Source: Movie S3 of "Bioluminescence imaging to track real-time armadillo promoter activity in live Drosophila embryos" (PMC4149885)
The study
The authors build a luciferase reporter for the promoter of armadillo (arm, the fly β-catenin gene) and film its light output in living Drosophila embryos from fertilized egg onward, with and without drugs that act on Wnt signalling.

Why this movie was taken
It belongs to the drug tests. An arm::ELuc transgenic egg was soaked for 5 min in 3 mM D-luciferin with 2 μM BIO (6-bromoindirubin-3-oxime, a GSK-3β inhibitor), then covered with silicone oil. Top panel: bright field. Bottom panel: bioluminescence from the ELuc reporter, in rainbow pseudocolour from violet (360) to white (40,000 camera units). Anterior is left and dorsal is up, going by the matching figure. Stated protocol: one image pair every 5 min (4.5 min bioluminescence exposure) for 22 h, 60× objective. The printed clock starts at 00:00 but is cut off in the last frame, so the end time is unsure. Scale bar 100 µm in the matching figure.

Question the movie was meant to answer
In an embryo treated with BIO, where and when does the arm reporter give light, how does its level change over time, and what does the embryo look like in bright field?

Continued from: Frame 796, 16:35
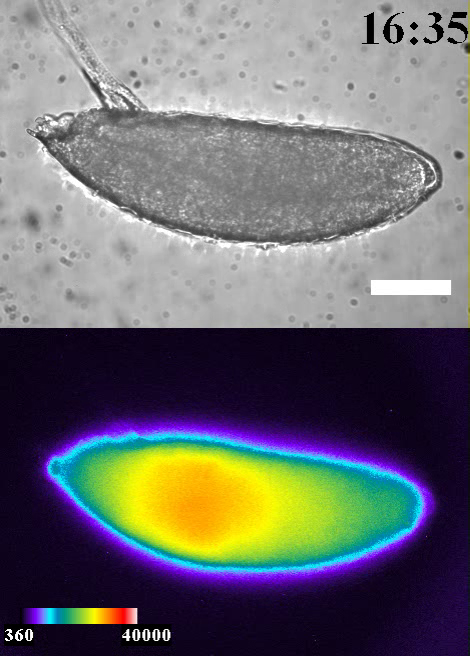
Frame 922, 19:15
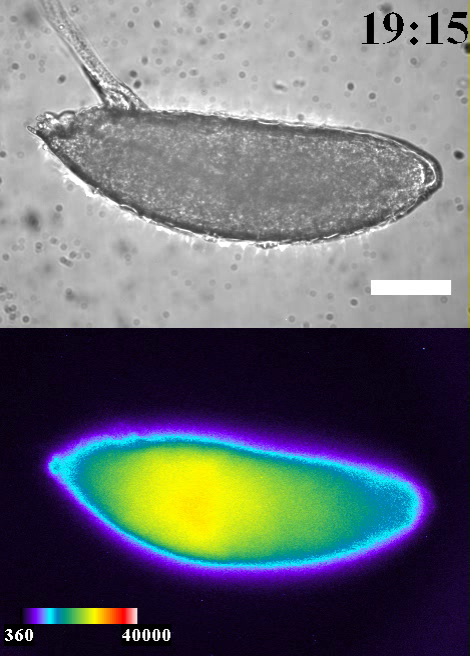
The embryo's ELuc output keeps sinking smoothly, fastest at the rear. The whole egg still loses about 6–7% of its light an hour, so the faster decline has continued. The core falls from slightly above 70% to about 65% of the intensity scale without moving. The posterior drops from about 40% to just over 30%, and a dim zone grows forward from the pole by roughly 70 µm.

This pattern argues against oxygen shortage as the main cause: a shortage should probably strike the deep core first, yet the core lasts best, while the pole beside the aeropyle fades most. Uneven enzyme loss, or residual synthesis in the core, fits better, though ATP or luciferin could also be running down posteriorly. None of these shows lower arm transcription.

Granules stay put. Late embryos of this age at 25 °C usually show tracheae, mouth hooks and twitching; none is visible, so arrest or lack of fertilisation is still favoured. Continuing light means some ATP remains, not that development continues, and BIO's role is unproven.

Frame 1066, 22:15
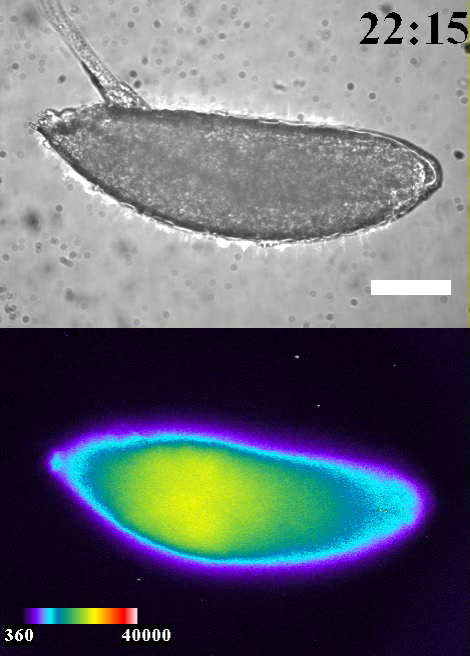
The embryo keeps running down its ELuc activity without a pulse or late recovery, but the loss slows to between 4 and 5% an hour. The core slips from about 65% to about 60% of the intensity scale, while the posterior pole falls from just over 30% to about 26%, again the larger proportional loss. The dim zone lengthens forward from the pole and the anterior tip fades at a similar rate, so light still retreats toward the core. A fractional loss that slows suggests that whatever drove the fall is weakening. Enzyme loss outpacing any remaining synthesis fits best, with falling luciferin or ATP possible; arm promoter shutdown is not demonstrated.

From the core, light declines smoothly toward the rear with no sharp step, so nothing here marks a segment or tissue boundary.

Granules barely move. Other embryos at 25 °C approach hatching about now, and both companion embryos of the study have left their shells before this clock time, yet no larval structure or movement appears here. This strengthens the case for arrest or lack of fertilisation. BIO cannot be named the cause from one egg.

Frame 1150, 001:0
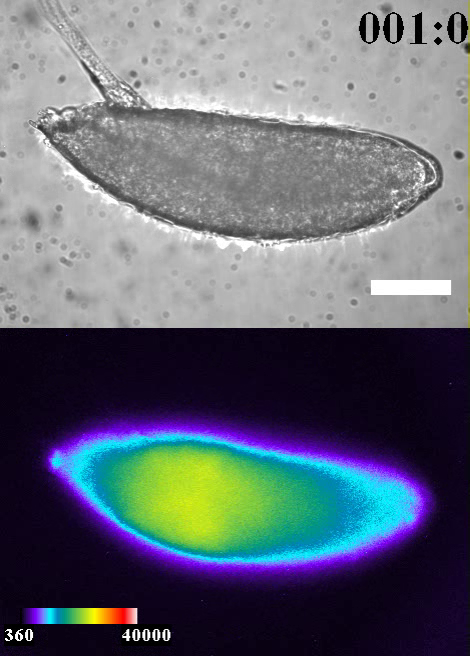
The embryo ends the movie, about 24 hours in judging from the last full reading of 23:45, still running down its ELuc activity without a final pulse, and more slowly than before, at about 3–4% an hour. The core slips only a few percent, to just under 60% of the intensity scale, and the dim posterior zone creeps slightly further forward. Enzyme loss outpacing residual synthesis still fits, as does falling luciferin or ATP. Because light from existing enzyme lags behind transcription, the arm promoter could have fallen silent many hours ago.

The granules stay put, and the embryo has not hatched or shown larval structures, although others at 25 °C hatch at about this age. Persistent light means some ATP and oxygen remain, so biochemistry has outlasted any visible morphogenesis. Arrest or lack of fertilisation is still the best reading, with BIO a possible but unproven cause.

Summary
The egg makes light when ELuc enzyme, expressed from the arm promoter, oxidises luciferin using ATP and oxygen, so its output reports accumulated enzyme and reaction conditions, not promoter activity alone. Light began in an anterodorsal patch at 00:00. Brief pulses behind the appendage and at the posterior pole (00:10 to 00:50) were too quick for transcription. From about 00:30 the anterior rose steadily, reaching two fifths of the intensity scale by 01:10 and about 70% by 02:30. A bright front advanced backward through the middle, the posterior gained proportionally faster from 01:55, and the peak itself moved backward by 03:00, probably through mixing plus continued synthesis from maternal, and possibly zygotic, mRNA. Between 04:20 and 04:45 coarse granules moved forward and the light redistributed with them; by 05:00 both had slid partly back. Output stayed above 90% in the core from about 04:45 to 07:45, total light peaking near 05:55, then sank, ends first, to just under 60% in the core. The fall was steepest, about 6% an hour, from 14 to 19 hours. Enzyme loss outpacing synthesis, or falling luciferin or ATP, could explain this. No furrow, segment or larval structure appeared, so arrest or lack of fertilisation is likely.

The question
The movie answers this partly. It shows where and when the reporter gives light: anterodorsally at 00:00, strengthening anteriorly by 01:10, extending through the egg by 02:30, strongest in a broad anterior-to-middle core at 10:45, and weaker throughout in the last frame, with the ends dimmest. Bright field shows an opaque yolky core with a granular rim early, and coarse granules throughout by 10:45; the egg remains in its shell, without visible segments, movement or hatching. The study's two companion movies look very different: their eggs start dark, stay dim for many hours on a scale ending at 6,500 units, light up in patches that include the middle of the body, and develop and hatch. This egg exceeds their whole scale from the start, if camera settings match. Its treatment could be the reason, but one egg that did not visibly develop cannot establish a BIO effect, nor can it separate arm transcription from maternal reporter mRNA, enzyme stability or substrate supply. The clipped clock leaves the end time uncertain.

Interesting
First, granules and light moved forward together, the granules by roughly 100 µm between 04:35 and 04:45, then rebounded within ten minutes. Yolk flow probably carried enzyme, perhaps during abnormal morphogenesis. I am fairly sure of the movement, less of its cause. Labelled membranes and yolk, filmed alongside light from a constitutive luciferase, would test it.

Second, light persisted for about a day without visible morphogenesis, so metabolism outlasted or proceeded without development. Lack of fertilisation, drug-induced arrest and culture damage all remain possible; concealment by the chorion is unlikely, because the companion movies show furrows and organs through it. In other work, normally laid eggs exclude dye at the vitelline membrane and rare or mutant ones do not (PMC10697589), so an unusually leaky shell is one guess that would explain both the strong light and the failure to develop. I am moderately sure that development was abnormal. Nuclear labelling, a dye-entry test, and BIO-treated, solvent-treated and unfertilised eggs would distinguish these.

Third, light began anterodorsally although maternal arm mRNA is broadly distributed in other work, and after about 14 hours the posterior faded proportionally faster than the core. Uneven reporter enzyme, substrate or ATP could cause this; the pattern is clear, its cause is not. ELuc mRNA and protein staining, luciferin reapplication, an ATP sensor and a constitutive luciferase would separate these.

